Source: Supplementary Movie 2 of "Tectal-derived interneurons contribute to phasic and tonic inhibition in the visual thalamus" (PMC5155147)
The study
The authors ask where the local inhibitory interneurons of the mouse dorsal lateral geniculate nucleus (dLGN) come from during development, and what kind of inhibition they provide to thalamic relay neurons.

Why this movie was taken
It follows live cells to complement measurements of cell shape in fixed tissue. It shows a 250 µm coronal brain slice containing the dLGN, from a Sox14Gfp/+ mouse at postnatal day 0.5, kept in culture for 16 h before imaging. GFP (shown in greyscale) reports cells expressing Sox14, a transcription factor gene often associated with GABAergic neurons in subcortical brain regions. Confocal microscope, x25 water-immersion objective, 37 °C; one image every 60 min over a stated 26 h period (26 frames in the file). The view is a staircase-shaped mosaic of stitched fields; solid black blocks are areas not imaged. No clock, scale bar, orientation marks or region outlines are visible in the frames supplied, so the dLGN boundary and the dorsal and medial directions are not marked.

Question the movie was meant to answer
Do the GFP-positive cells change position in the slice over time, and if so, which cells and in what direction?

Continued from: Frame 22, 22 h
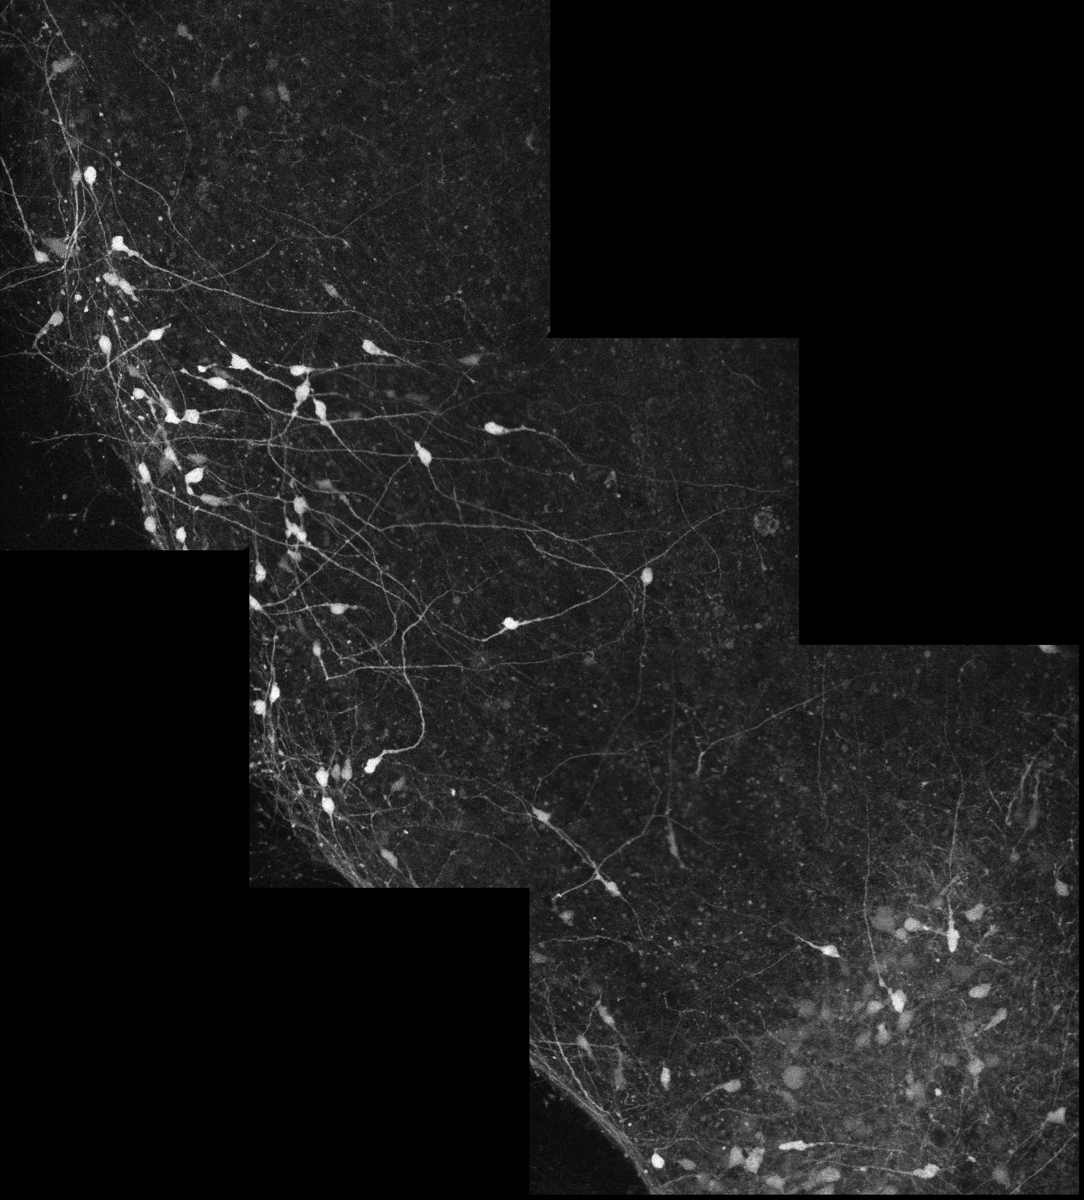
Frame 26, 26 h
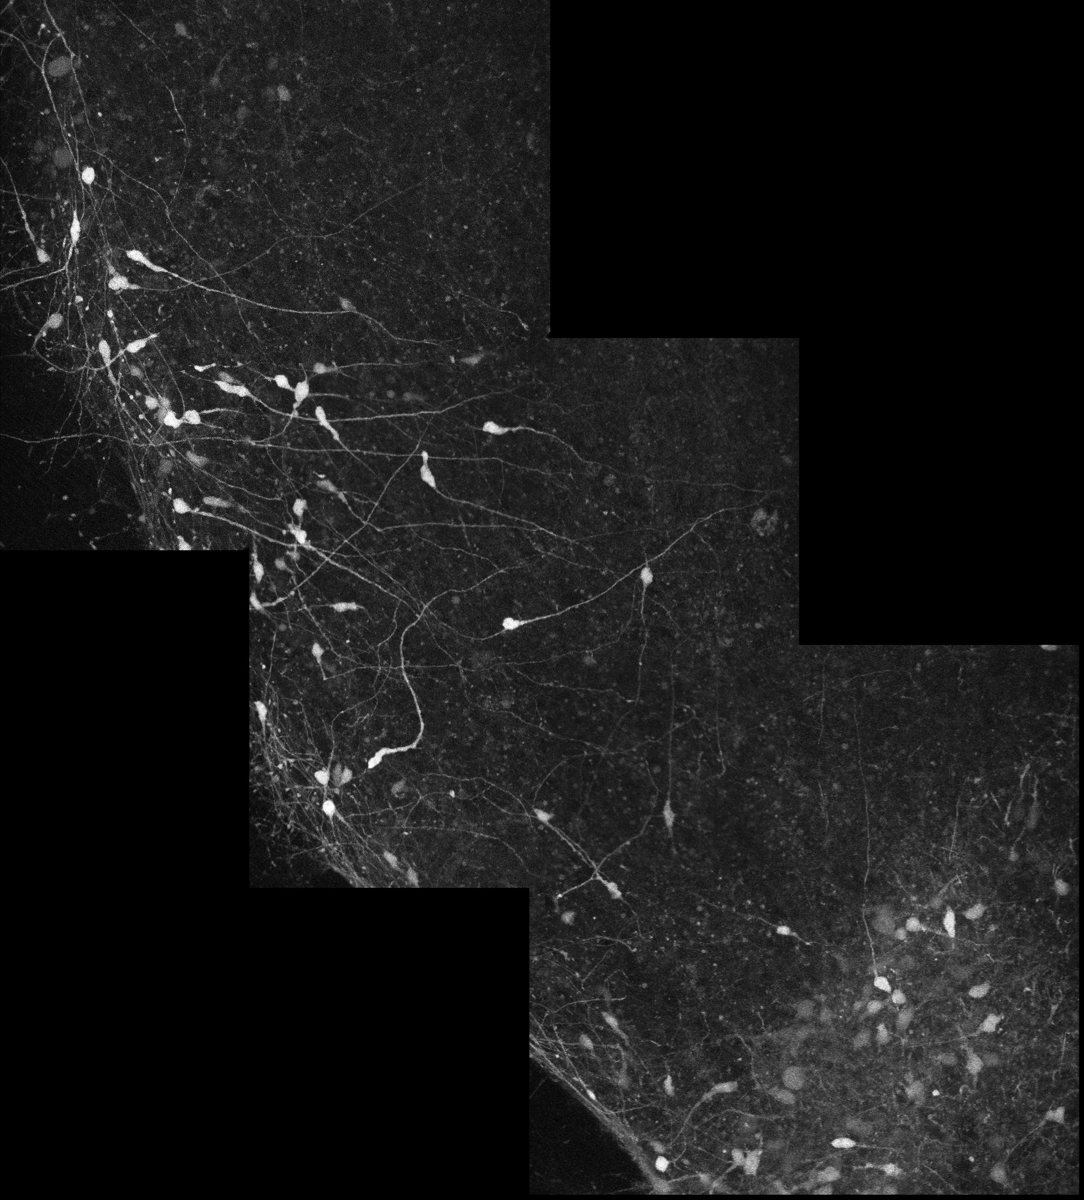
The Sox14-expressing neurons are still migrating, and the marginal fibres continue to release cells inward. One neuron leaves the margin in nearly even hourly steps, its soma following a long process that already reaches well inside; a neighbour farther along the margin steps inward mainly before 23 h, and another joins the inner knot between 23 and 24 h. A deeper soma lengthens as it advances, leaving a bulbous trailing stub, probably cytoplasm not yet pulled forward.

In the dense population, the front neuron travels farther into sparse tissue, fastest after 25 h. The rear neuron of that former pair ends its long pause: it stretches into its own, differently directed process and by 26 h stands clear of the stationary cell beside it. Two others shift in opposite directions, so cells there also lack a common heading.

Two bright somata, one near the margin and one deeper, vanish within an hour each, without first rounding up; abrupt death or exit from the imaged depth is possible.

Overall, most of the sparse cells that moved went inward while also progressing toward the dense population, but with two-way traffic this movie cannot establish their origin.

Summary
Young Sox14-expressing neurons, probably future interneurons, are still finding their places in the newborn visual thalamus. Each extends a long, often branched leading process, then draws its soma along it in steps separated by pauses. Between 0 and 9 h, many sparse cells stepped obliquely, inward and along the margin toward the dense GFP-positive population (probably the intergeniculate leaflet), while a few went the opposite way and some left the field. One forked neuron kept its inward branch, lost the other by 7 h, and moved its soma only later, mainly at 10–11 h and 17–19 h. Two neurons met by 12 h, then took separate arms of a fork by 21 h. Cells kept leaving the marginal fibres until 26 h, while several deeper neurons barely moved after 14 h. Most of the dense population stayed put, but at least five cells in it moved; two set out in tandem after 5 h, and the front one reached sparse tissue. A few cells vanished, some after rounding up, probably through death, though exit from the imaged depth is possible.

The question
The movie answers this partly. It clearly shows that GFP-positive cells change position: somata move relative to stationary neighbours, which excludes simple slice drift. The movers are mainly sparse, elongated neurons at or just inside the margin, with a few from the dense population. Of fifteen mobile sparse neurons followed by hand, nine moved both inward and toward the dense population, four moved away from it, and two moved toward it but back to the margin. This sample favours bright cells and is not exhaustive. In a sister slice, sparse cells also advance from the far side toward the dense band. In other work, mouse dLGN interneurons come from the midbrain, and the lineage fills the nucleus from before birth to the first postnatal days [PMC7906600], so the sparse cells may be such arrivals. With no dLGN outline and no view of earlier journeys, this movie cannot show where they originated or whether they entered the dLGN.

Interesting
First, process orientation changes. Just inside the margin, the average process axis swings by about 20–25° from oblique along the margin to more directly inward, mostly before 14 h, and then holds. Part of the early change could come from an abrupt change in the imaging at 5 h, but the swing continues afterwards. Neurons may switch from following marginal fibres to responding to an inward cue; perturbing retinal axons or candidate guidance signals would test this.

Second, some deeper neurons stay almost fixed from 14 to 26 h yet keep long processes. They may be settling and beginning to differentiate, or the culture may be slowing. The pause is clear, its cause uncertain; longer imaging with later maturation markers, alongside newly plated slices, could separate these.

Third, two neurons travel in tandem through the dense population and then part: the front one covers about nine soma lengths into sparse tissue by 26 h, while the rear one pauses from 18 h and resumes along a different process after 25 h. This could mean a minor second source of cells, passage of outside cells through the population, or local wandering. The movement is convincing; photoconverting dense-population cells and following their fate would test it.

